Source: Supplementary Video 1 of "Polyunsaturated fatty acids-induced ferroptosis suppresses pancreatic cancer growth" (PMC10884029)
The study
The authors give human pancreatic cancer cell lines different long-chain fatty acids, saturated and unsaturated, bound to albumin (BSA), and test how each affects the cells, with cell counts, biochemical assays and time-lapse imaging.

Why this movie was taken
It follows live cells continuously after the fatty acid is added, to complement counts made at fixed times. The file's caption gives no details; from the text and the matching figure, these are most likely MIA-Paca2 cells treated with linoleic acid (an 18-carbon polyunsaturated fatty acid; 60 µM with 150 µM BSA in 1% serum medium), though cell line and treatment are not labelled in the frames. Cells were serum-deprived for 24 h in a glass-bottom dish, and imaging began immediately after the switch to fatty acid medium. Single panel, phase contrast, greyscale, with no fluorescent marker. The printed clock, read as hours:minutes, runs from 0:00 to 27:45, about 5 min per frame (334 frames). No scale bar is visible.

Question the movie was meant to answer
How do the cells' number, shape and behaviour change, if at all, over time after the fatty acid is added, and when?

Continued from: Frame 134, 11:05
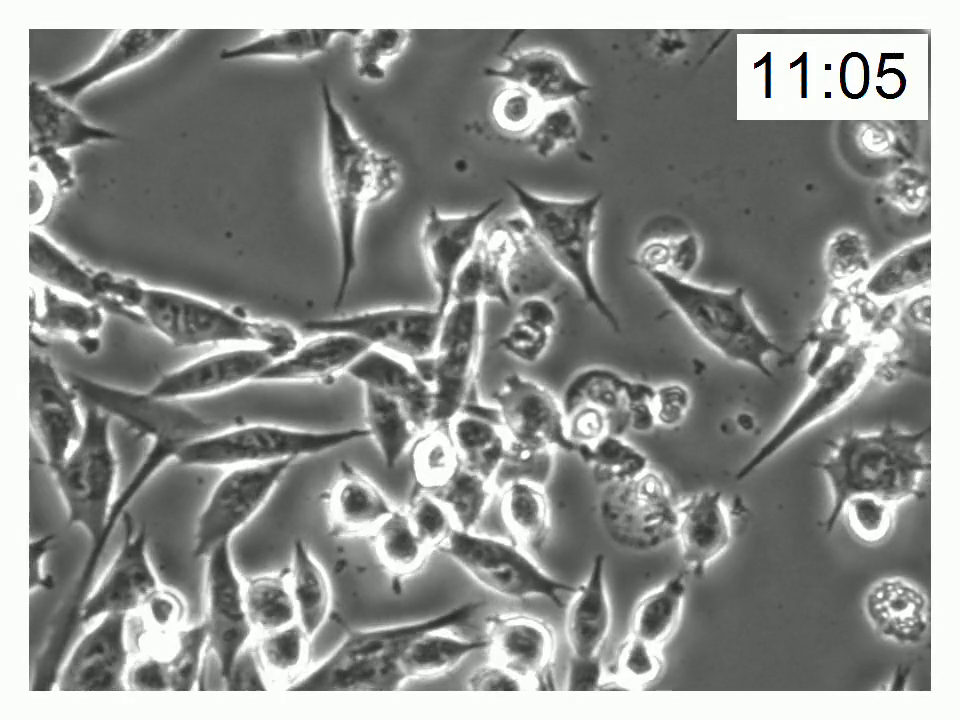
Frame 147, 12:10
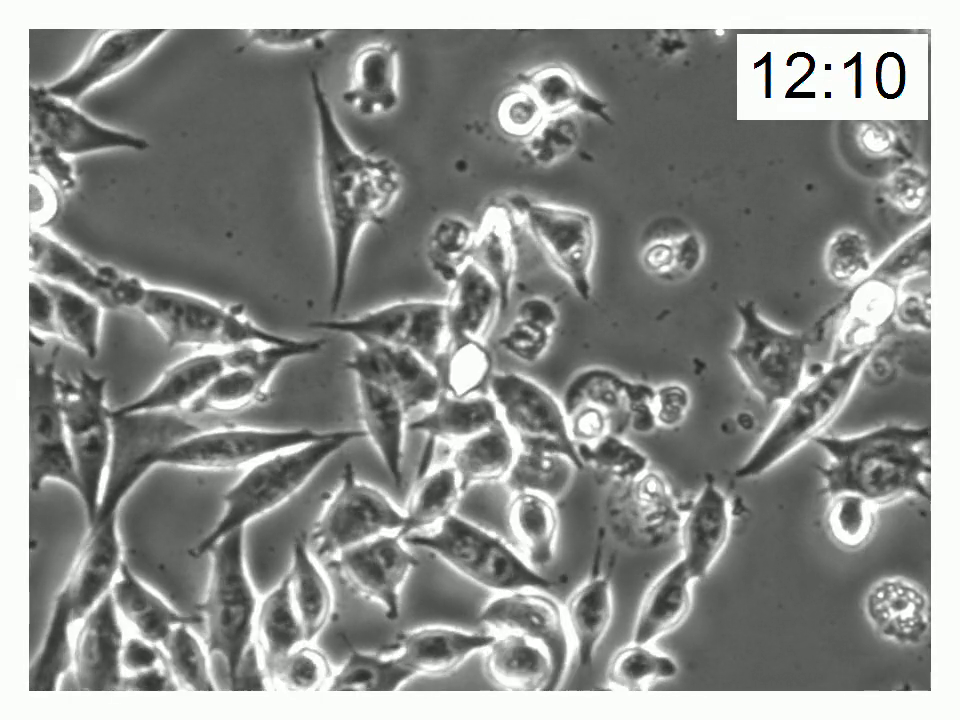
Lytic death resumes in one cell while most recent daughters spread. In the upper-central group, a flat triangular cell narrows by 11:40, balloons into a pale sphere by 11:50 and collapses to a dark, grainy remnant by 12:00–12:10. This repeats the earlier swell-and-lyse pattern, and its touching neighbours stay intact.

The left-edge and lower-left blebbing cells settle into flattened neighbours, supporting division. The grainy cell above the central ghosts elongates, so my suggestion of early injury was wrong.

Rounding is not always mitosis or injury: a left-central spindle and a lower spindle are round at 11:50, then respread by 12:10 without visible cleavage. Their tails probably released and actomyosin pulled the cell bodies together before re-adhesion. A migrating cell likewise moves off its old ghost toward the right-hand group.

The central refractile cell stays compact and shifts upward over its neighbours, so its viability remains unclear. The right-hand blebbing cell shows two bodies at 11:25, but crowding hides its outcome.

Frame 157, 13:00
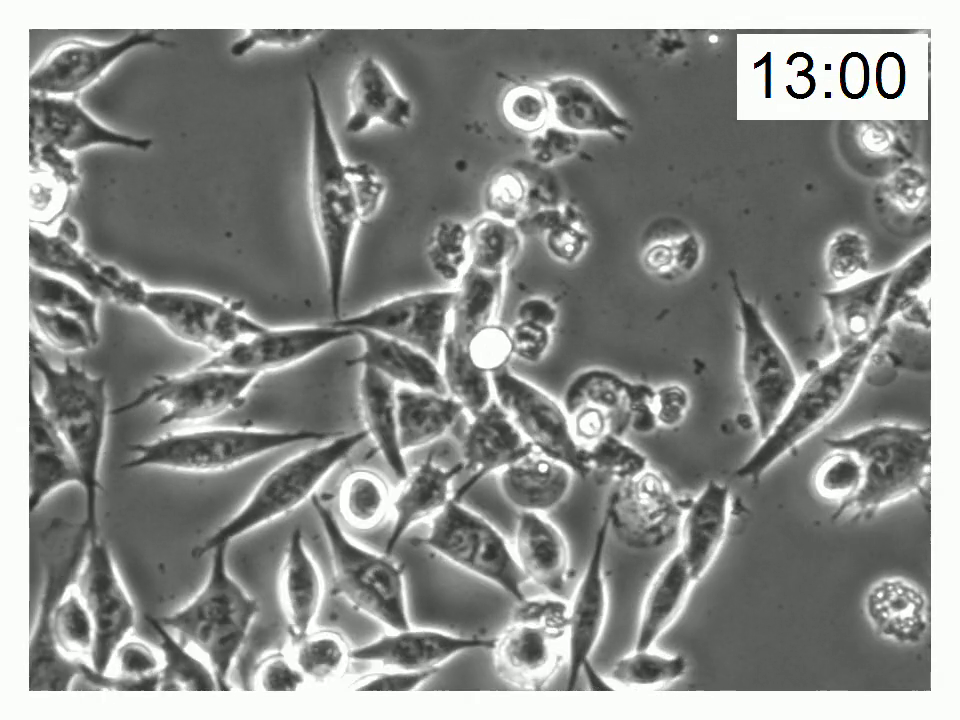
Lytic death picks up again, this time as neighbours fail in succession. In the upper-central group, the triangular cell still flat at 12:10 balloons into a pale sphere by 12:20 and collapses to a grainy remnant by 12:35. The elongated cell beside it rounds by 12:40 and is grainy by 13:00, suggesting further injury; the refractile bead above it is probably the core of the old ghost, pulled along. I called touching neighbours intact at 12:10; that protection was short-lived here, so spreading peroxidation or shared vulnerability both remain possible. A curved lower-cluster cell also pales and crumples by 12:25, while its round neighbour becomes lumpy, its fate open.

Attachment continues elsewhere: a flat cell emerges where the right-hand cell blebbed, favouring completed division, and the spiky cell nearby elongates into a spindle. A spread central cell withdraws to short spikes by 12:50 and is a smooth sphere by 13:00, probably entering mitosis. The compact refractile central cell still has not respread.

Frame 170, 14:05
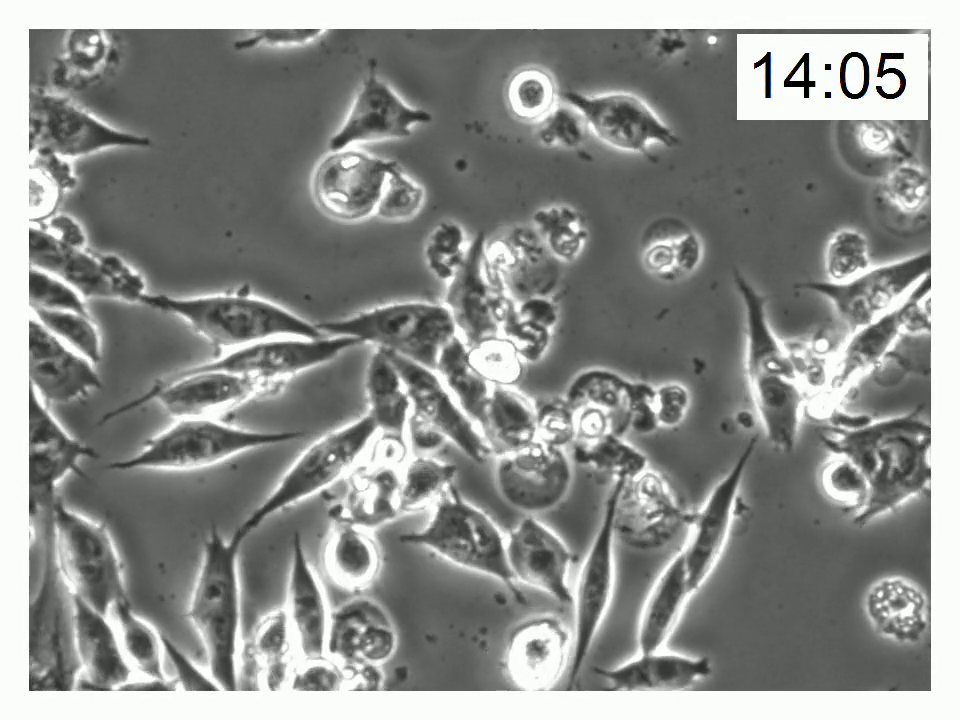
Lytic death now intensifies at several separate sites, while other cells still round up and bleb as if dividing. In the upper left corner a spindle swells to an oval by 13:45 and is a grainy body by 14:00. A long central cell lying against the old ghosts swells by 13:30 and is a shrunken bead by 13:40. A triangular central cell close by lifts, balloons by 13:55 and then collapses. A tailed lower-cluster cell is a pale, grainy balloon by 13:40. The two central failures could reflect local spread, but the distant ones argue against spread alone; a shared, accumulating stress, perhaps membrane peroxidation, would fit both but remains unproven.

The long spindle beside the old ghost rounds by 13:30, stays smooth and refractile to 13:55, then swells and loses its halo. It may have died in mitosis, so smooth rounding does not guarantee division.

The central sphere from 13:00 erupts into blebs by 13:45, as does a right-hand spindle that rounded by 13:45 and blebs by 14:05. Both resemble mitotic exit, though daughters are unresolved. Amid the upper-central ghosts, one slender cell remains attached.

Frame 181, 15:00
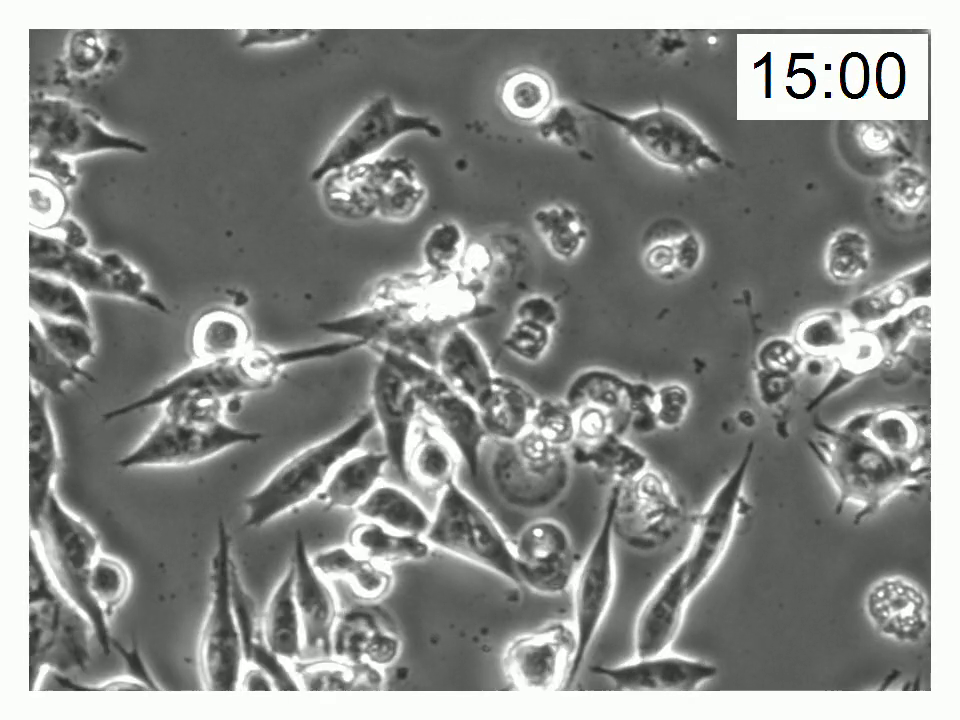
Division catches up with death in this interval, though lysis continues nearby. The central blebbing mass from 13:45 gathers into distinct bodies by 14:25, and by 15:00 flat new cells are wedging between their neighbours, so that cell divided; crowding hides whether all of them are its daughters. The smooth sphere below stays round to 14:30, blebs by 14:40 and gives two connected bodies by 15:00. The right-hand blebbing spindle also resolves into two round cells.

The slender survivor among the upper-central ghosts probably rounds by 14:30, then erupts into lumps at 15:00, perhaps at mitotic exit; the compact refractile cell is no longer distinct beside it. A left-central spindle rounds by 14:25 and stays smooth.

Death remains abrupt: a right-hand spindle, still flat at 14:40, is a grainy remnant by 14:50, with a strand left on the glass. Two central cells round, then turn grainy or bubbled. The rounded cell beside the old ghost collapses by 14:25, confirming its death, though not that it was in mitosis. Proliferating and failing cells thus still coexist, with no common outcome.

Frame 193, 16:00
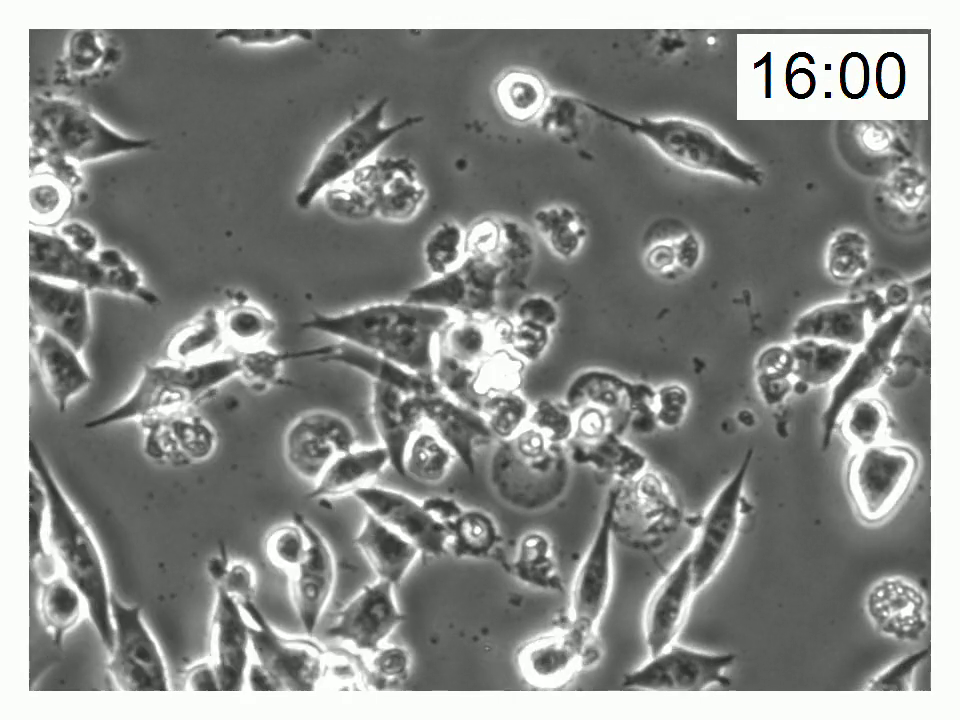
Division and lysis now run at the same pace, and fast swelling takes several cells that had looked healthy. A triangular central cell, still flat at 15:10, balloons by 15:20 with its nucleus exposed, then is a grainy remnant by 15:30. A spindle nearby swells at 15:40 into a pale bubble by 15:50, while the cell touching it stays flat; a left-central spindle crumples over the same period. The round cell wedged in the central cluster loses its halo from 15:30 and shrinks to grainy contents, another rounded cell that failed without dividing. Rapid volume failure still fits peroxidised membranes, but does not prove them.

The left-central sphere blebs at 15:10 and yields two bodies by 15:50, supporting mitosis. The pair below it separates and is flat by 16:00, and the right-hand daughters become spread or spindle-shaped cells, so adhesion recovers within an hour. One upper-central body also spreads by 15:40, favouring division. The lumpy refractile mass beside it is probably not its sister but the compact refractile cell that was already there before the blebbing, and which still has not spread. The spiky right-hand cell retracts by 15:20 into a large refractile body against its round neighbour, its fate open.

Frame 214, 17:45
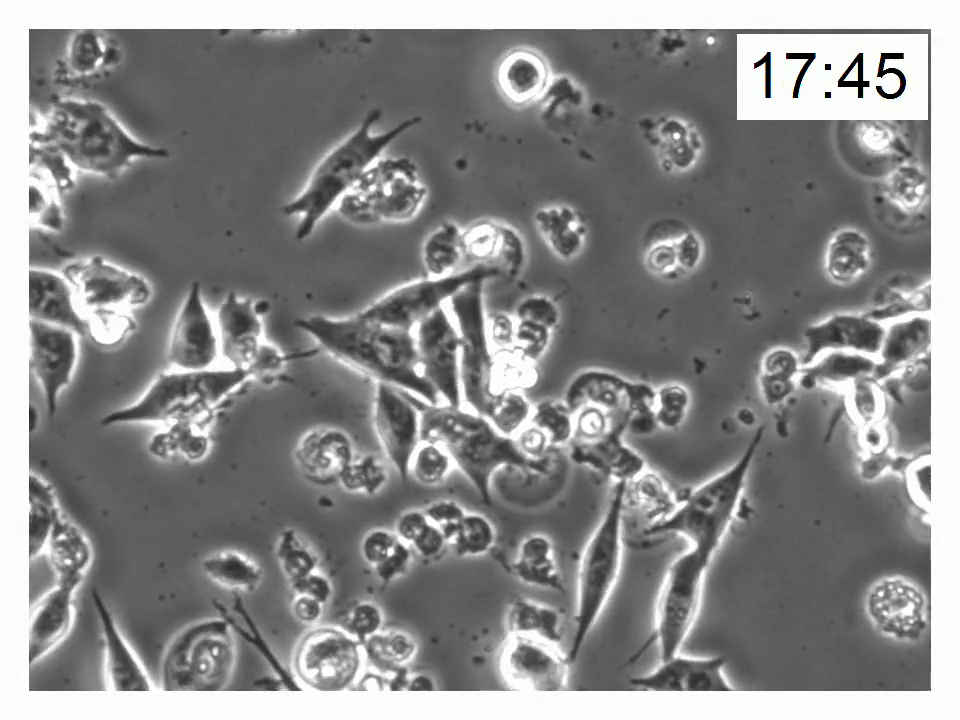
Death now outpaces division, and the lower cluster loses most of its flat cells within about an hour. A spindle there swells by 16:10, and it, its round neighbour and the small spindle touching the old swollen cell above are all grainy beads by 16:20. A polygonal cell follows at 16:30 and the last two between 16:55 and 17:05, leaving a chain of dark remnants. The sequence resembles spreading injury, but isolated cells fail too: the upper-right spindle is flat at 16:20, swollen with its nucleus exposed at 16:30 and collapsed by 16:40. Failure this fast again suggests membrane rupture, perhaps once peroxide defences are exhausted. A lower-left spindle also swells and turns grainy, and two bottom cells enlarge and pale.

The left-central pair spreads by 16:50, confirming division, and the central group stays flat and tightly packed against corpses, so resistance is patchy. The compact, lumpy refractile body beside it has stayed bright and unspread for hours, so a condensed, dying cell is more likely than delayed mitotic exit. A left-edge cell rounds, blebs violently by 17:00 and settles into two bodies by 17:40, probably another division.

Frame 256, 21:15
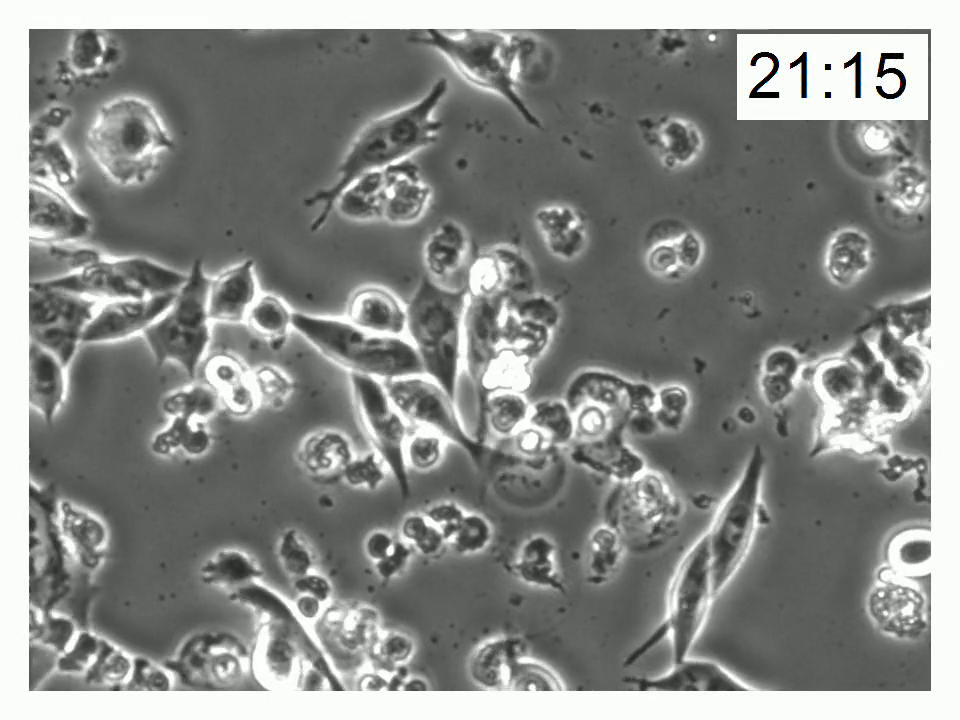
The survivors hold and extend one connected band while lytic death continues at its edges, so the losses are no longer sweeping whole clusters. Both bodies from the left-edge blebbing cell reattach: the lower is a flat spindle by 18:35 and the lumpier upper one spreads by about 20:00, confirming division. By 21:15 such cells link the left edge almost to the central group. The long-unspread refractile cell at the top also flattens by 18:55 and becomes a branched spindle, showing that prolonged rounding need not end in death. A very large, flat cell with an outsized nucleus, possibly the giant cell of the first hours, slides in at the left edge from 19:40 and stays spread among remnants to 21:15.

A left-central spindle rounds by 18:55, becomes contorted, then leaves refractile round bodies by 20:40. Mitotic exit is likely, but their lineage is unclear.

Failures continue: the lower-left spindle swells by 19:40 and only beads remain there by 20:05. A lower-central spindle shortens, then is a grainy remnant by 19:45. The tapered upper-left cell swells into a grainy disc by 21:15, probably early volume failure. The right-edge group contracts into a refractile mass, its fate open. This uneven survival may reflect differing peroxide defences, still untested.

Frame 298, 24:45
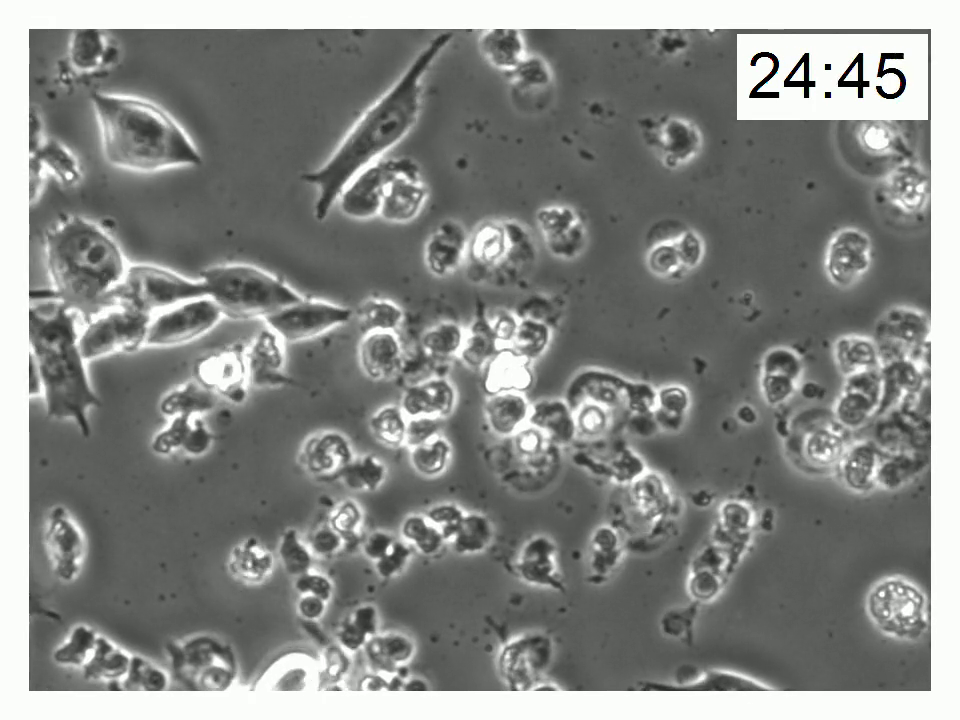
Lytic death now sweeps the central group that I had treated as resistant. Its cells fail one by one over about an hour: a small upper cell is grainy by 21:30, a lower-middle cell bubbles by 21:45, and swelling then takes the right-hand, lower, left and uppermost cells in turn between 22:00 and 22:25. This stagger among touching cells fits injury passing between neighbours, though a shared threshold with cell-to-cell scatter would look similar. The two right-hand spindles still taper at 23:00, swell by 23:10 and are a string of beads by 23:35. At the bottom left a small cell turns grainy by 24:00, and the long spindle lets go by 24:05 without ballooning, its body rounding against a refractile neighbour while a stranded process withers. The branched top spindle rounds by 21:50 and is a remnant by 22:25, so its earlier recovery was temporary. The contracted right-edge mass breaks down by 24:45 as its cells balloon.

The left band survives, its tip cell spreading into a spindle that nearly touches the new corpses. A cell above it rounds by 21:50, turns lumpy, then spreads with an intact nucleus by 24:45; I cannot see whether it divided. The upper-left disc also flattens and tapers, so my suggestion of early volume failure was wrong. Recent death in neighbours therefore does not doom a cell; survivors may have stronger peroxide defences or less oxidisable lipid.

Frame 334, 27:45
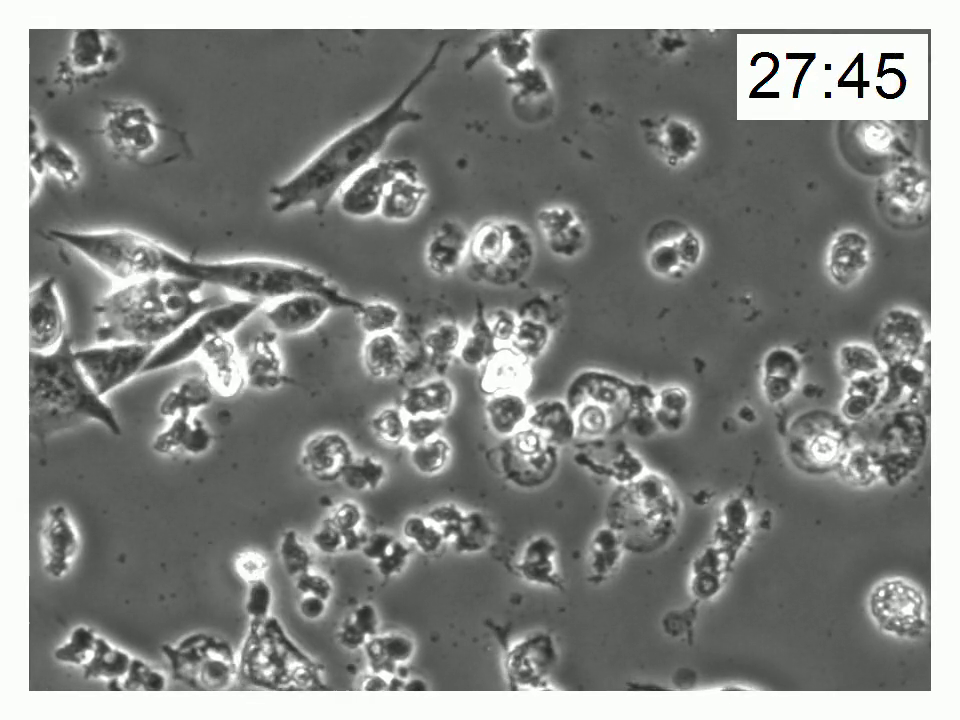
Lytic death continues one cell at a time, leaving a small surviving minority by the end of the movie. The upper-left tapered cell, whose recovery I noted at 24:45, swells into an oval with an exposed nucleus by 25:15 and is a grainy remnant by 25:45, with retraction strands left on the glass, so that recovery was only temporary. A large refractile cell at the bottom pales into a grainy sphere by 27:15, then becomes a lumpy, angular body. Volume failure and collapse seem likelier than respreading, but the movie ends before deciding.

The left band still works: its cells slide past one another and lengthen into overlapping spindles, and the top spindle crawls along a corpse. One band cell has turned granular and vacuolated, so even survivors may be stressed. The lumpy body below the band keeps blebbing without producing clear daughters. Overall, early divisions failed to offset cumulative, swelling-type death. Ferroptosis remains plausible, but showing that linoleate caused it needs BSA-only and peroxidation-inhibitor controls.

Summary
These cells, probably MIA-Paca2 given albumin-bound linoleate, first attach, crawl and divide, then die abruptly and mostly lytically. Cells normally build such a fatty acid into membranes, store it or oxidise it; its double bonds can also feed lipid peroxidation. The culture begins mostly flat and intact, with some rounded or damaged cells after serum deprivation. From 1:05 cells round for mitosis, bleb violently at exit and respread within about an hour. Death starts early but small: rounded right-edge cells balloon from 1:15, one interior cell lyses at 3:00, and clustered deaths follow at 5:15–6:10. Between about 8:35 and 11:45 I see no new ballooning and division dominates. Death then returns in two waves, 11:50–17:05 and 21:25–24:40, the first taking much of the lower cluster and the second the central group. Dying cells typically swell, lose their halo and collapse within 10–30 minutes, though a few stay ballooned for an hour or more, suggesting loss of volume control and membrane rupture. By 27:45 a small band of spindles and a few isolated cells survive among corpses.

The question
The movie answers what happened and when, but only partly answers whether the fatty acid caused it. Divisions roughly replace losses for about 15 hours, then viable cells fall steeply. Bare glass rises from about 30% of the field at 4:00–13:00 to 43% at the end. The share of the field that changes between frames stays near 16–21% until 16:00, falls to about 10% from 17:00 and to 5% after 24:00, nearly all of it in the surviving cells. Shape changes from flat or spindle, through mitotic or non-mitotic rounding, to ballooning and collapse. I scored about 60 deaths by eye, and cells enter and leave the field. Without a BSA-only panel, serum deprivation or imaging stress could contribute, and phase contrast cannot establish ferroptosis. Earlier work found that albumin-bound linoleate slows MIA PaCa-2 growth over 7 days, while saturated and monounsaturated fatty acids do not (PMC1968911).

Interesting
1. Deaths cluster in space and time: 34 pairs fell within about one cell length and 30 minutes of each other, against about 8 expected if death times were shuffled among the same places (p < 0.001). Confidence in clustering is high, in propagation low, because neighbours may share lineage or local conditions. In other human cells ferroptosis spreads by diffusing reactive oxygen and crosses small gaps without contact (PMC11639682), so an intact touching cell does not exclude it. Image a peroxidation sensor and a membrane-impermeant dye with and without ferrostatin-1.

2. Blebbing at mitotic exit is unusually violent but usually reversible (1:30–2:35), while some smoothly rounded cells swell and die without visible cleavage (13:30–14:25). Altered membrane lipids might weaken the cortex, or this may be normal for the line. I am confident of the blebbing, unsure of mitotic death. Use a chromatin reporter and BSA-only and oleate controls.

3. The left band survives to 27:45, although individual recoveries elsewhere prove temporary. Survivors may have stronger peroxide defences, more lipid storage, or simply luck; in other cells, cell cycle arrest raises droplet storage of polyunsaturated fat and blunts ferroptosis (PMC10761718). Confidence in inherited resistance is low. Track lineages, measure GPX4, ACSL4 and lipid droplets, then rechallenge regrown survivors.

